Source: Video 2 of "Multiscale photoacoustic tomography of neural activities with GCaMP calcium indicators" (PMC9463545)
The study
The authors test whether photoacoustic (PA) imaging, which detects ultrasound produced by light absorption, can record calcium signals in transgenic flies and mice, alongside ordinary fluorescence.

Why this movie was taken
A living, head-fixed adult Drosophila expressing the calcium indicator GCaMP5G in cholinergic neurons receives a puff of ethyl acetate odor (described as 5 s long) on the antennae. Video 2 has the head cuticle intact; Video 1 has it removed. Left: grey is normalized PA amplitude, mostly cuticle pigment, showing antennae, compound eyes, head and thorax; the green rectangle is normalized GCaMP fluorescence at 488 nm excitation. The small red dashed circle presumably marks the PA recording site, in the antennal lobe region. Right: fractional signal changes, PA yellow, fluorescence green; grey bar, odor on; scale bars 5% and 5 s. Printed clock 0.11 to 41.47 s, about 0.11 s per frame. Image scale bar 150 µm.

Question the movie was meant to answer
Do the PA and fluorescence signals change around the odor puff, and how do their time courses compare?

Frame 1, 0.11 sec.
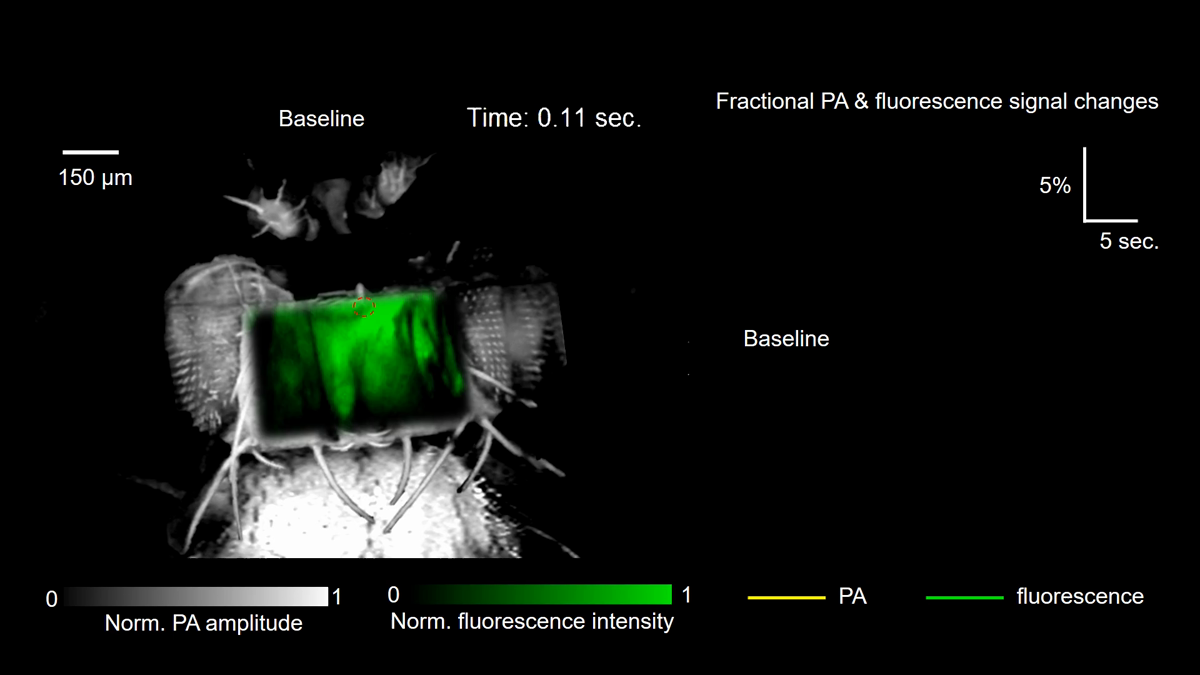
The fly's olfactory pathway is at rest here, before any odor arrives. Antennal sensory neurons carry receptors that ethyl acetate can activate, and from other work they are cholinergic, sending axons to glomeruli in the antennal lobe. There they excite projection neurons, most of them also cholinergic, while local interneurons, many of them GABAergic, restrain the output. GCaMP5G should therefore report both the incoming axons and many of their targets. When spikes open voltage-gated calcium channels, calcium binds the sensor's calmodulin domain, which then clasps its M13 peptide and shifts the chromophore to a state that absorbs more 488 nm light. Fluorescence reports the emitted light, whereas PA reports absorbed energy turned to heat, so the two need not change by equal fractions.

The head is labelled "Baseline" and neither trace has begun, so this frame gives the resting state but no measure of its stability. GCaMP fluorescence is already present across the central head, as expected from resting calcium, ongoing activity and dense cholinergic expression. Its dark streaks probably reflect overlying cuticle or tracheae as much as neural anatomy. Pigmented cuticle dominates the PA image, outlining ommatidia, bristles and thorax; at the probable recording site near the front of the brain, such static absorption could dilute a small calcium-dependent PA change.

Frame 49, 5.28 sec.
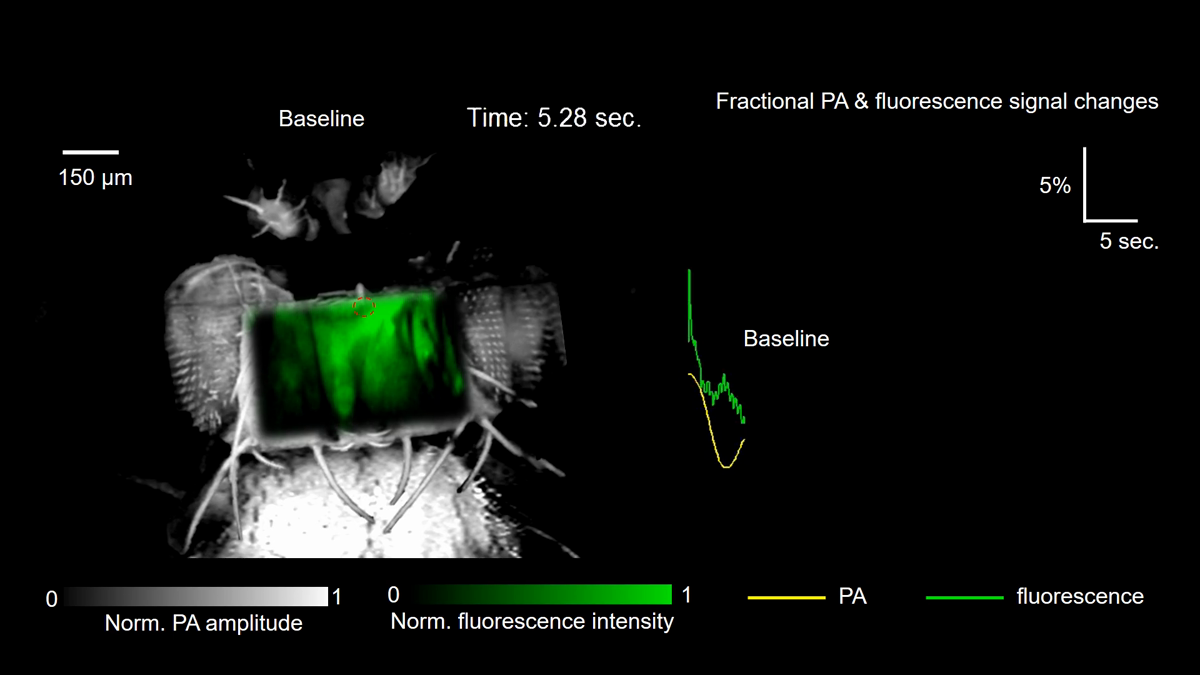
The olfactory pathway is still without odor, yet its resting signal is not steady. The fluorescence trace at the probable antennal lobe site jumps by about 5% at its first step, but the head image does not brighten with it, so the jump probably comes from how the trace was processed rather than from calcium. The trace then falls roughly 11% from that peak by 5.28 s, fast at first and then slower, with a brief partial rebound near 3.5 s. The whole imaged head dims gently over the same seconds, so a slower loss is real. It could be GCaMP bleaching, a reversible dark state under 488 nm light, or neural activity settling after the fly sees the light come on; in other flies blue excitation light evokes a transient response in the first few seconds [PMC6395010].

PA falls about 6% until roughly 3.6 s, then recovers about 2% while fluorescence keeps dropping. Bleaching alone would not reverse like that, and one shared calcium change should not drive the two apart, so small brain movements, laser drift or filtering (the PA curve is very smooth) probably contribute. The expression pattern across the head is essentially unchanged. An odor response must therefore stand out from spontaneous swings of several percent.

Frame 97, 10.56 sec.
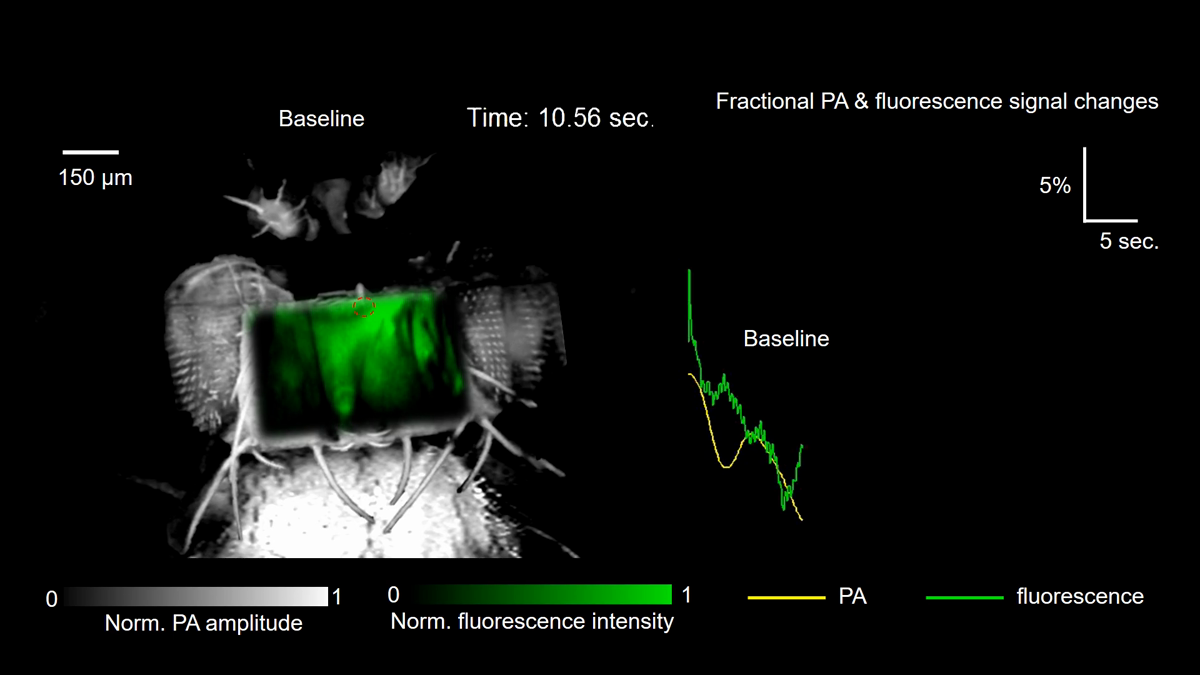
The fly's olfactory circuit is still without marked odor, yet the GCaMP fluorescence trace at the probable antennal lobe site turns upward. It first falls about 5 to 6% more to a low near 8.8 s, pausing around 6 to 7 s and dropping steeply at the end, then regains about 4% by 10.56 s, mostly in the last second. Bleaching alone cannot produce that recovery. Spontaneous firing in cholinergic neurons, raising calcium faster than pumps clear it, is one explanation; changing light delivery or movement in depth are others. The head image itself is still flat at 10.56 s, so the upturn may be partly a product of how the trace was smoothed, and it is weak evidence for a burst on its own. Odor reaching the antennae before its marker appears is possible but unsupported.

PA peaks near 6 s and then falls about 6%, tracking fluorescence down until roughly 8 s but not following it up. The shared decline could reflect bleaching, falling calcium or movement. The later split fits a calcium change too small for PA against pigment absorption, or delayed by smoothing, but also an optical artifact in either channel. The fluorescence pattern across the head stays essentially the same, so no regional recruitment is evident.

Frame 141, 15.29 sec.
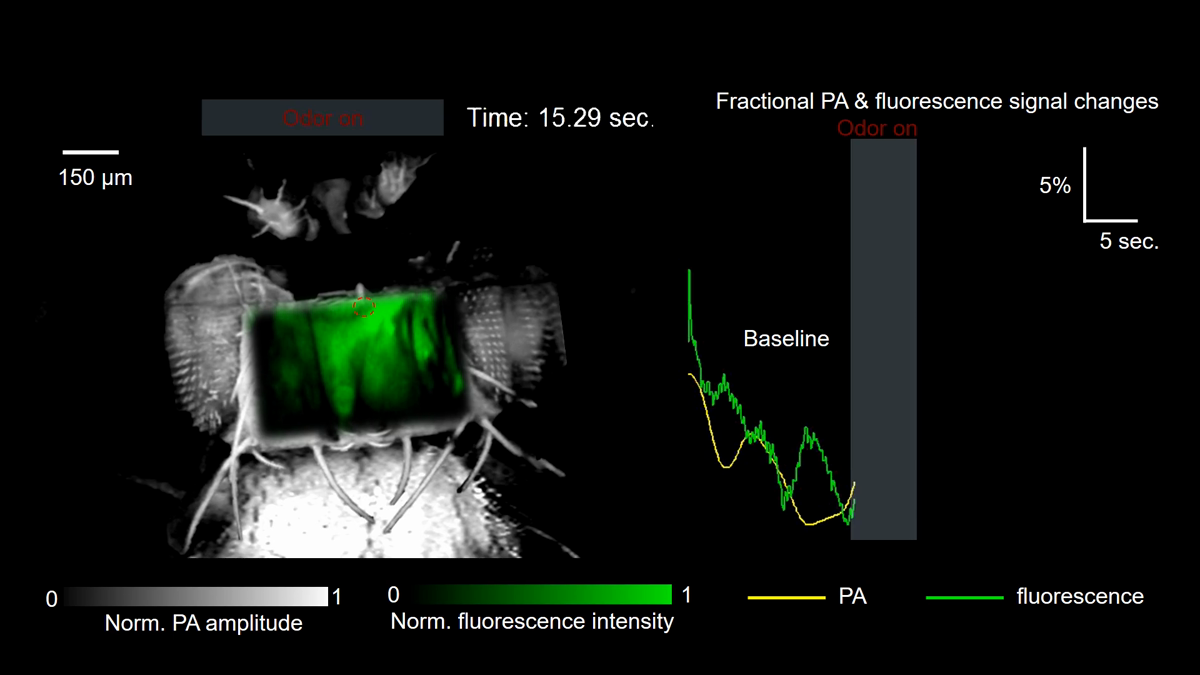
The fly's olfactory pathway now enters the odor period, and both signals are rising, though only the first half second has been recorded. Before that, the unprompted fluorescence rise peaked near 11 s, about 5% above its low, then fell about 6% by roughly 14.6 s. All parts of the imaged head brightened together within about half a second near 11 s and then faded without visible sideways movement. This course fits a spontaneous burst of cholinergic activity followed by calcium clearance, though a change in light or depth would also look uniform. The three-second fall is probably too slow for GCaMP5G unbinding alone, so activity may have waned gradually. PA bottomed near 11 s and crept up about 1% as fluorescence fell, which weakens the case for one shared calcium signal.

Around odor onset, near 14.8 s, fluorescence regains only about 1%, in the direction expected if ethyl acetate is driving antennal axons and projection neurons. PA gains slightly more, but its upturn steepens before the marker, perhaps through smoothing or drift. Neither rise yet exceeds the baseline swings, and the expression pattern looks unchanged.

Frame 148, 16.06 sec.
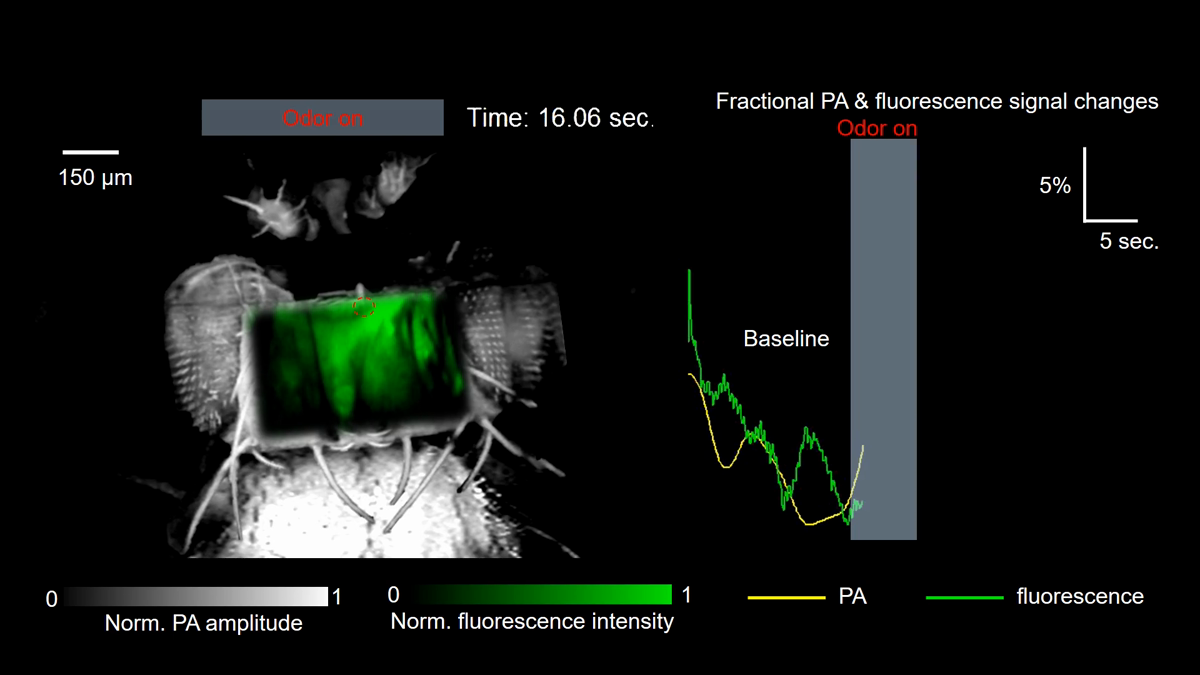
In the second or so after marked odor onset, the fly's antennal lobe shows no clear, sustained calcium rise. GCaMP fluorescence stops climbing and flickers within about 1%, so the similarly small gain at onset cannot be taken as the start of an odor response. The vapor may still be reaching the antennae, or sensory input may be only partly recruited, with early excitation balanced by GABAergic interneurons or adaptation; bleaching could also mask a small rise.

PA meanwhile climbs steadily by about 2.5%, to roughly 5% above its low near 11 s and faster than any earlier PA rise. More calcium-bound GCaMP5G would increase absorption, but the same molecules should brighten with no real delay, so PA running ahead is hard to explain by calcium alone. Smoothing that spreads a later rise backward, slight brain movement, or different sampled depths are plausible causes. The GCaMP pattern across the head shows no new regional recruitment.

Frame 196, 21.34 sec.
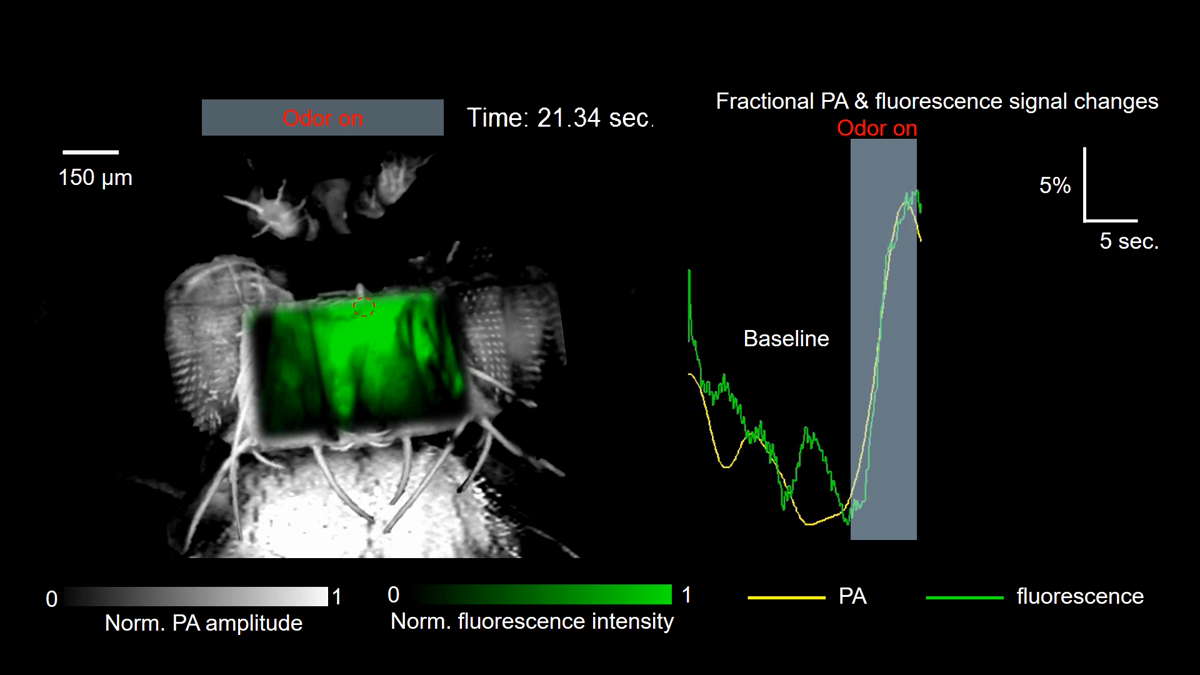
The fly's cholinergic neurons now probably mount a strong odor response. The GCaMP fluorescence trace at the recording site lifts off near 16.4 s, climbs about 20%, mostly within 2 s, and peaks near 21 s as odor ends, well above the baseline swings. The head image brightens clearly only from about 17.2 s, more than 2 s after the marker, so smoothing probably spreads the trace's rise backward. Vapor delivery may explain the lag; sustained antennal drive to projection neurons, with calcium entry outpacing clearance, would explain the climb. The earlier flat second was therefore delay rather than a weak response.

GCaMP brightens across all of the imaged head, and every part starts within about 0.2 s of the others. More than the antennal lobe may be active: projection neurons excite Kenyon cells, also cholinergic, and a puff can stimulate antennal mechanosensory neurons. But such synchrony is equally expected if cuticle scatters light from one source, and the brightest tissue reaches the display limit, hiding its true peak. The dark streaks brighten at their edges without shifting sideways, so lateral tissue movement does not explain the rise.

PA leads early, then rises nearly in step with fluorescence from about 17.4 s, supporting a shared calcium-dependent absorption change. Its very smooth curve could spread the onset still further back. PA peaks near 20 s and loses 2 to 3%, while fluorescence has barely turned down; smoothing or movement in depth could cause that lead.

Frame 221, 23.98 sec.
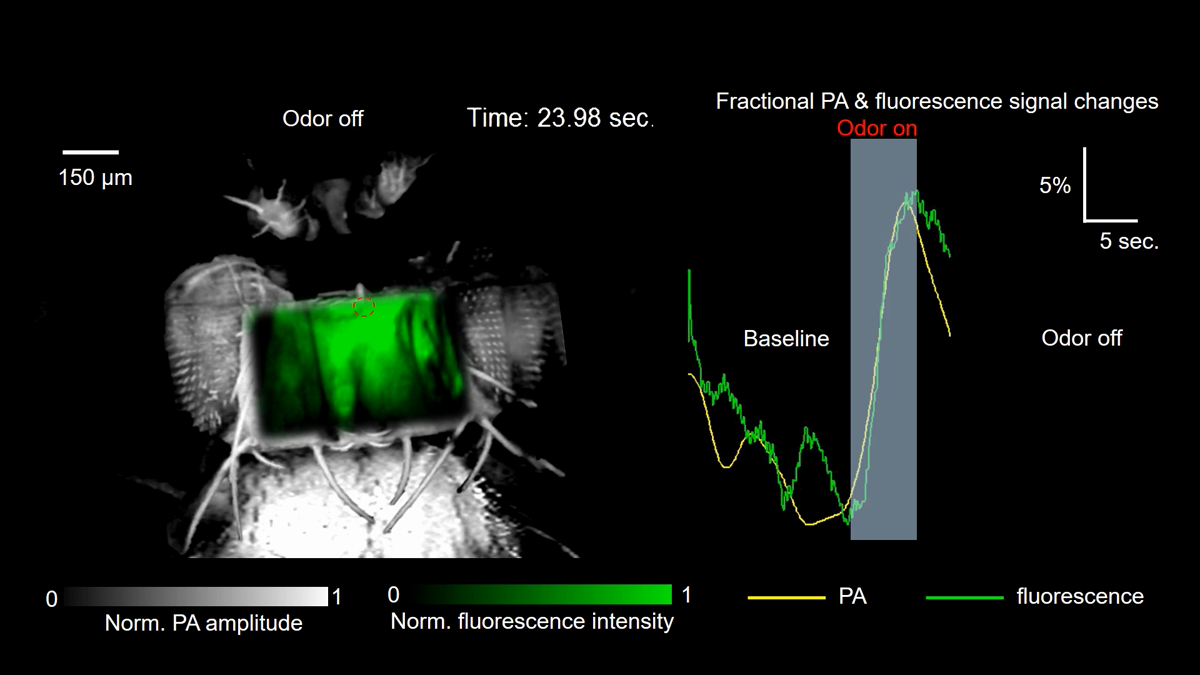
The fly's cholinergic neurons begin to recover after the odor ends, but their calcium falls slowly. About 3 s past the peak, GCaMP fluorescence has lost only 4 to 5% of its roughly 20% rise, with a brief pause near 22.5 s, and much of the central head stays bright. In other neurons, GCaMP5-type sensors release calcium within about a second, so unbinding alone probably does not set this pace. Lingering vapor, continued firing of antennal neurons and their targets, or slow pumping of calcium out of the cytoplasm and into the ER could each sustain the signal.

PA drops about twice as fast, now roughly 9% below its peak and nearly in a straight line. That supports a reversible, odor-related change, but one shared calcium signal should not split so widely. PA may sample a smaller, faster-recovering region while scattered fluorescence pools many neurons; movement, drift or smoothing could also contribute. Bleaching alone would not explain the split.

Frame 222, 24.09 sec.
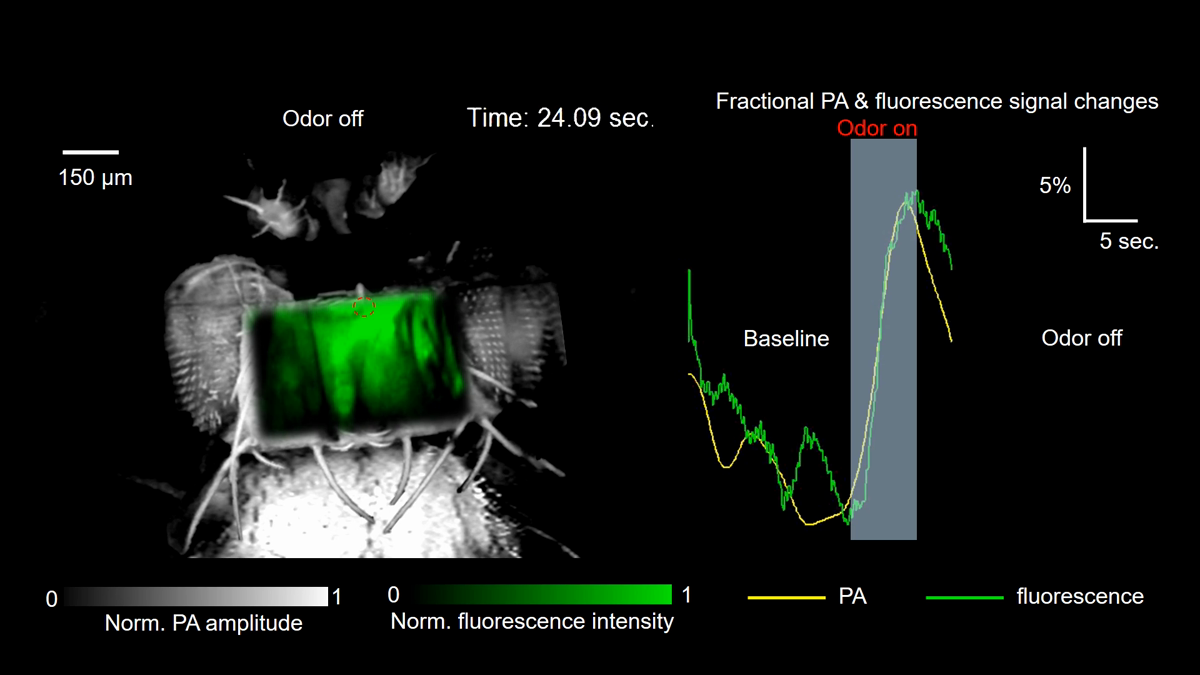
The fly's cholinergic neurons are still recovering from the odor response, but 0.11 s is too short to show a new phase. GCaMP fluorescence at the recording site steps down by just under 1%, leaving it about 5 to 6% below its peak. That step is close to the trace's frame-to-frame flicker, so it cannot yet be called faster calcium clearance.

The central head and the dimmer tissue on one side both lose brightness together, while the dark streaks keep their shape and place. Much of that drop only undoes a one-frame brightening at 23.98 s: the head is now just slightly dimmer than a few frames before it. A rise and fall over so short a time, in every part of the head at once, is probably too quick for calcium and GCaMP5G together, so a flicker in 488 nm light or video compression is likelier than neurons falling silent. The gentle decline underneath still fits fading odor drive.

PA continues its smooth decline by roughly 0.4%, with no matching step, though its smoothing would hide one.

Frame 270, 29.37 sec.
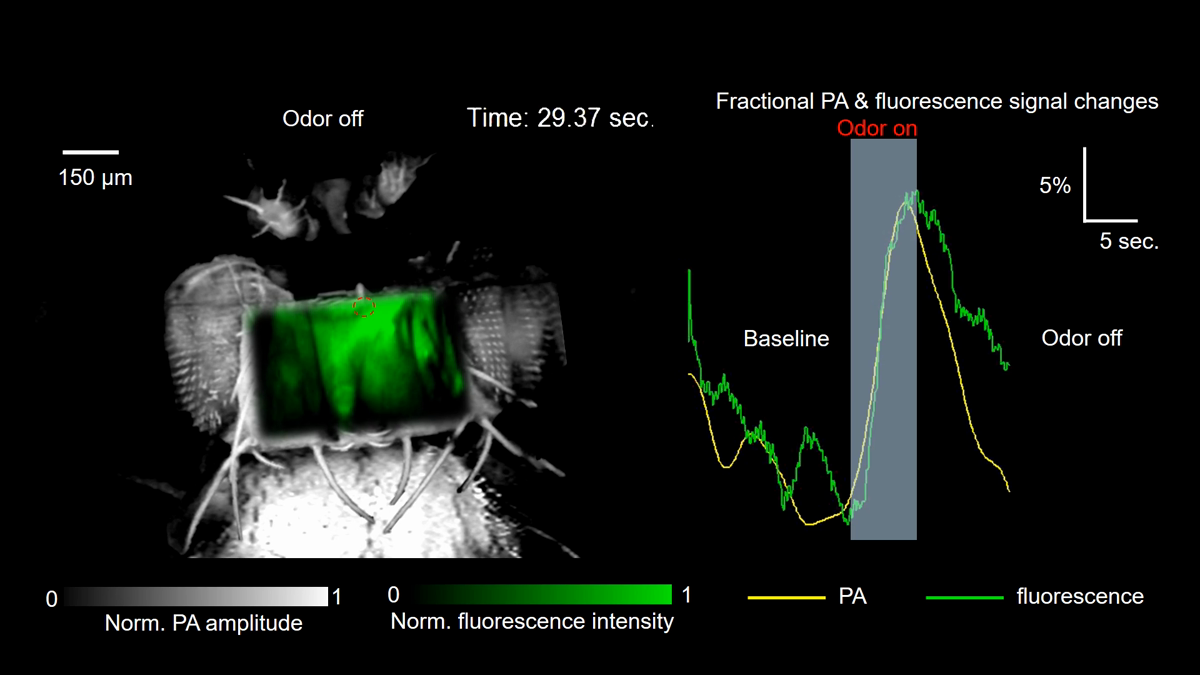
The fly's cholinergic neurons continue to recover from the odor, in stages rather than along one smooth decay. GCaMP fluorescence drops about 3% within the first second, stays nearly level from about 25 to 27 s, then loses another 3%. The small step at 24.09 s therefore now looks like part of a real, faster fall. That drop is slow enough for GCaMP5G to follow if antennal drive stops and calcium is pumped out. The plateau could reflect lingering vapor, continued firing or slower calcium clearance in some neurons, though slight brain movement could also produce such steps.

Fluorescence has now lost about half its rise, yet it lies near its level in the first seconds of recording, so the true resting level is uncertain. PA falls about 10% more, slowing near 27.5 s and steepening again at the end, and has undone roughly 90% of its rise. Its fall through the fluorescence plateau argues that the two methods sample different tissue or carry different drifts.

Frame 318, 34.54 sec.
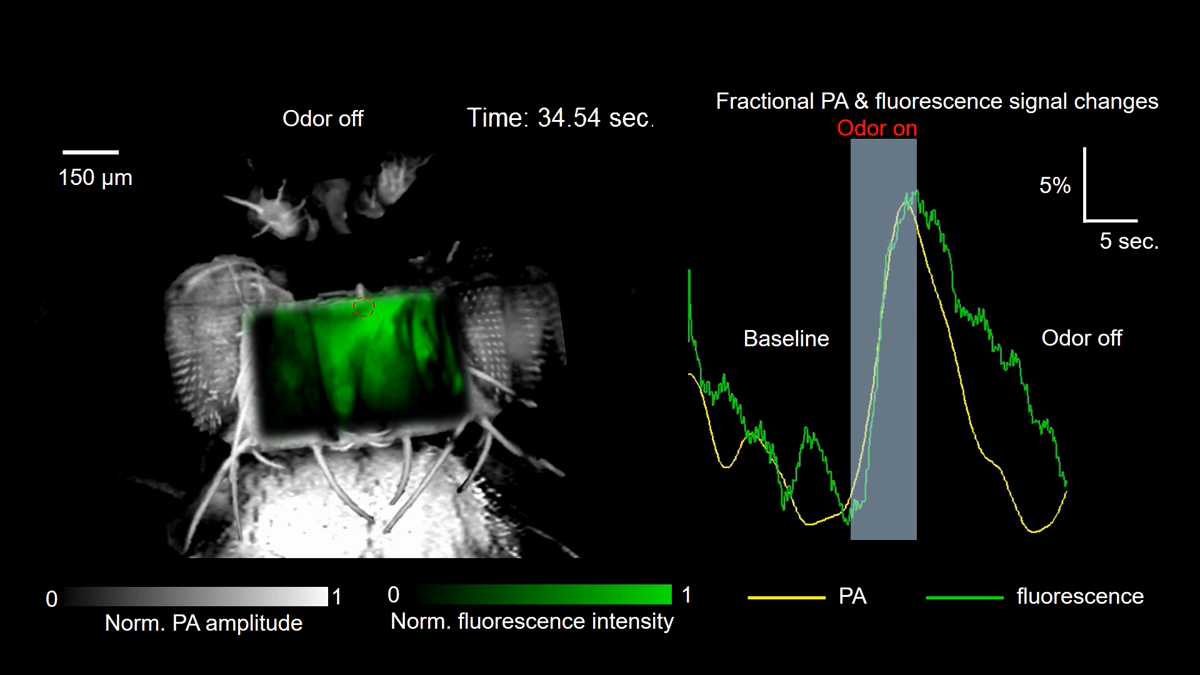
The fly's cholinergic neurons have now cleared most of their odor-evoked calcium. GCaMP fluorescence holds for about a second, falls some 3 to 4%, pauses again from roughly 31.5 to 33 s, then drops another 4%, undoing about 90% of its rise. The central head dims with its streak pattern largely unchanged, favoring a broad fall in calcium over a large brain shift. Repeated steps suggest that residual drive fades unevenly, perhaps in bouts of firing, though movement or light drift could contribute. Passing well below its first-seconds level suggests that the early brightness was a poor resting reference.

PA bottoms slightly below its pre-odor low near 31.6 s, then regains nearly 3% while fluorescence keeps falling, so the traces meet in value while moving in opposite directions. A shared calcium change would not do this, and the rebound is no larger than PA's baseline swings, so drift, filtering or small movements are likelier than renewed neural activity. Both methods therefore show a reversible response, with PA recovering several seconds sooner.

